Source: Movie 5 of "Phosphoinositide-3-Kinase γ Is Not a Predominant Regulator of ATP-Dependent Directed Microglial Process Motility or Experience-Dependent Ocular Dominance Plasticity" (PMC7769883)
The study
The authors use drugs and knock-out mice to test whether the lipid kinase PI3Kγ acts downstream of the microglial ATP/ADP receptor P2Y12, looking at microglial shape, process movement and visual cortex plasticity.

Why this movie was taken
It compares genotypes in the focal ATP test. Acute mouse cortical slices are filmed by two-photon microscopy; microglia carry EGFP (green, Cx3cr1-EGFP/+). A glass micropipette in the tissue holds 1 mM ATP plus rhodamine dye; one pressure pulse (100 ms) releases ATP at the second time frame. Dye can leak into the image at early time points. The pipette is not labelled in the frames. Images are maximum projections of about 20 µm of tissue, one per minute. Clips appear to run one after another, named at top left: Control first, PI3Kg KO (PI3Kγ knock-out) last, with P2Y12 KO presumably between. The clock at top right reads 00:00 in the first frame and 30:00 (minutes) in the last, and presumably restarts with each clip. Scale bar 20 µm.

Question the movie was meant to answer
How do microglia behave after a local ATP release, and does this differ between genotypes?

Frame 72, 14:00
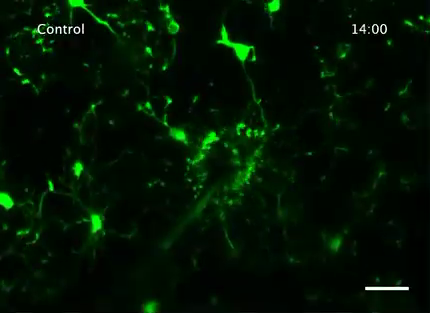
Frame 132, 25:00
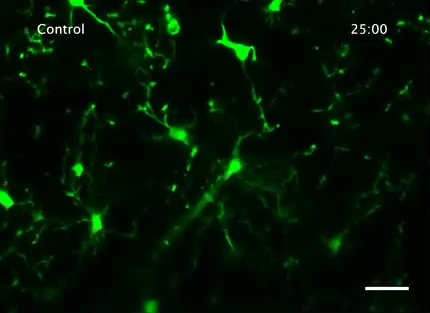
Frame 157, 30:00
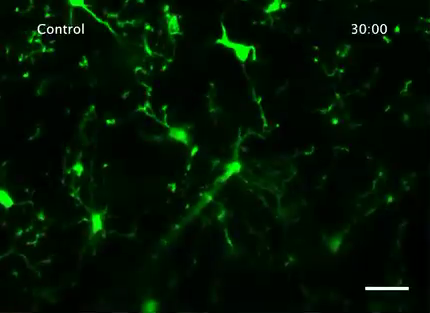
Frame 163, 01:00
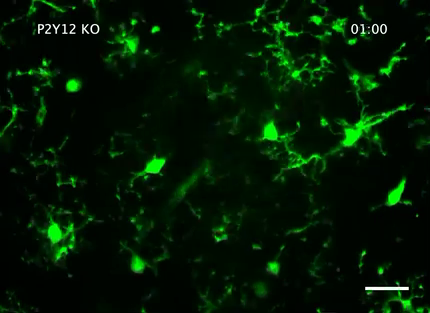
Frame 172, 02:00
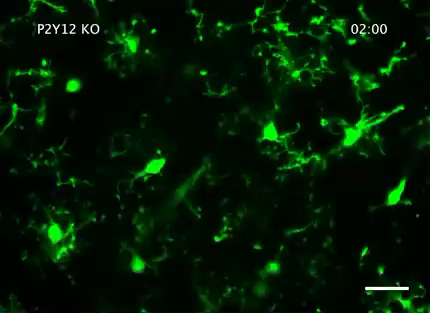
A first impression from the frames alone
Slow approach ends in an abrupt collapse of the ring into one compact mass. Seen: the control ring keeps an open centre for many minutes, then endings from several sides close into one knot between 14:00 and 18:00 at roughly 3-4 µm/min, against about 1 µm/min before. The PI3Kγ knock-out repeats this, from a ragged arc at 27:00 to a rounded knot at 30:00. Inference: a separate final step, such as tip-tip adhesion, contractile pulling or relayed ATP release between tips, may take over once endings come close. It survives loss of PI3Kγ. A steeper gradient near the source is a simpler alternative.

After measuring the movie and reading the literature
Immune-cell tips bunch into a knot around ATP
In all eight filmed brain slices where microglia responded to an ATP pipette, their tips ended in one knot, but whether they truly speed up at the end is unsettled, because the test that assumes no centre found a consistent late speed-up in only one of the eight.

The test this claim most needs came out against it. If the ring truly collapsed faster at the end, the hole inside it should shrink faster too, wherever its centre is. The largest empty circle did so at every threshold in only one of eight clips, the PI3Kγ knock-out, and in the Movie 5 control it shrank steadily. That test is conservative, since its late window includes time after the hole has filled. Tracking in 3D, an ATP sensor and force measurements cannot be done from these movies.

What is seen is firm. Microglial endings around the ATP pipette form a ring or arc and finish as one compact knot in eight of eight responding clips, including one PI3Kγ knock-out and one PI3Kγ inhibitor clip. No knot forms in the four clips with P2Y12 knock-out, elinogrel, wortmannin or cytochalasin. The authors already show the knot and say processes clog the pipette.

Evidence for quickening is uneven. Seen from the knot, the far side of the control ring goes from under 1 to 4-6 µm/min while the 0 and 30 degree sectors barely change. Over six clips, 27 of 34 hand-chosen sectors fit a faster second phase, but only 15 of 34 switch within four minutes of the knot. Far control arcs arrive at 16-17 minutes against 24-34 extrapolated, and IPI-549 sectors all arrive within a minute of each other; but this measure runs one to five minutes early even in near sectors, and in Movie 3 arrivals are not synchronous. Optical flow rises gradually, peaks before the control knot and is about zero without P2Y12. The paper's mean velocity is flat and then falls. Cell bodies hold still, so tissue collapse is unlikely.

I conclude, by inference, that ordinary P2Y12 chemotaxis to a leaking point, with crowding and an off-centre knot, explains most of the apparent collapse. A modest real speed-up remains possible, clearest in one control and one IPI-549 clip. Whether adhesion, pulling or a changing ATP field contributes is untested. The first reader's 3-4 µm/min describes the far side of one ring, not the whole ring, and the knock-out repeats the knot, not a measured speed.

The nearest opened paper (PMC6916289) followed such fronts by sector every 30 seconds; its curves could not be viewed and may already settle the matter. The next step is to replot such data aligned to closure, then track tips in 3D with an ATP sensor.

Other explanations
1. Geometry, projection or centring as the SOLE cause of the speed-up. For: empty-circle result in 7 of 8 clips and the 6-12 um offset. Against: size of the far-side early arrival, IPI-549 and PI3Kg KO. About 30% (contained in the best explanation); it does not explain away the knot.
2. Tip-tip adhesion or contraction. For: fused mass then straight stalks in the control. Against: no force data, no pull on nearby somata, no late jump in the control lumen. Untested; about 15%.
3. A saturating ATP contour that recedes as leak falls or ATP is degraded. For: near sectors of IPI-549 and of Movie 3 wait at about 8 um before closing. Against: Movie 3 arrivals are not synchronous; no ATP readout. Untested; about 12%.
4. Relayed ATP release. No evidence either way; about 5%.
5. Tissue collapse, drift or repeated frames. Under 3%.

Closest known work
Nearest: PMC6916289 (P2Y13, opened, passages): 1 mM ADP pipette in slices, stacks every 30 s, front distance in 32 sectors and clear area over time, complete convergence in about 15 min. Same phenomenon, better assay; speeds are averaged over sectors and time. No late acceleration is stated in the passages read; its Figure 4 curves could not be viewed and may show or exclude one. Left as possibly new: only that far-side arcs quicken late in some clips.
PMC7769883 (source, opened): same movies, convergence and clogging; no sector-resolved speed.
PMC5783715 (THIK-1, opened, passages): convergence on a 1 mM ATP pipette, same front algorithm; no final step mentioned in the passages read.
PMC7798195 (opened; the words searched gave no useful passage).
PMC11487088 (abstract only): microglial traction proposed in zebrafish wound closure; other scale, hours.

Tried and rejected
Whole-circle ring peak jumped once the knot appeared. Ridge paths forced to the knot make the correlation of radius with late speed (0.75-0.98) largely circular; unforced half-rise times were used beside them but run early and their 6 um band can catch the knot's edge. PI3Kg KO paths were too ragged for speeds. Power-law exponents spread from 0.23 to 1.27, no single law. Core brightness is not specific: it rises from 17 to about 100 in P2Y12 KO through the pipette tip. One script failed on a syntax error. Searches for models or myosin work found no direct precedent. Not run: an empty-circle fit ending before the hole fills, and time-shifted group means; no calls were left.

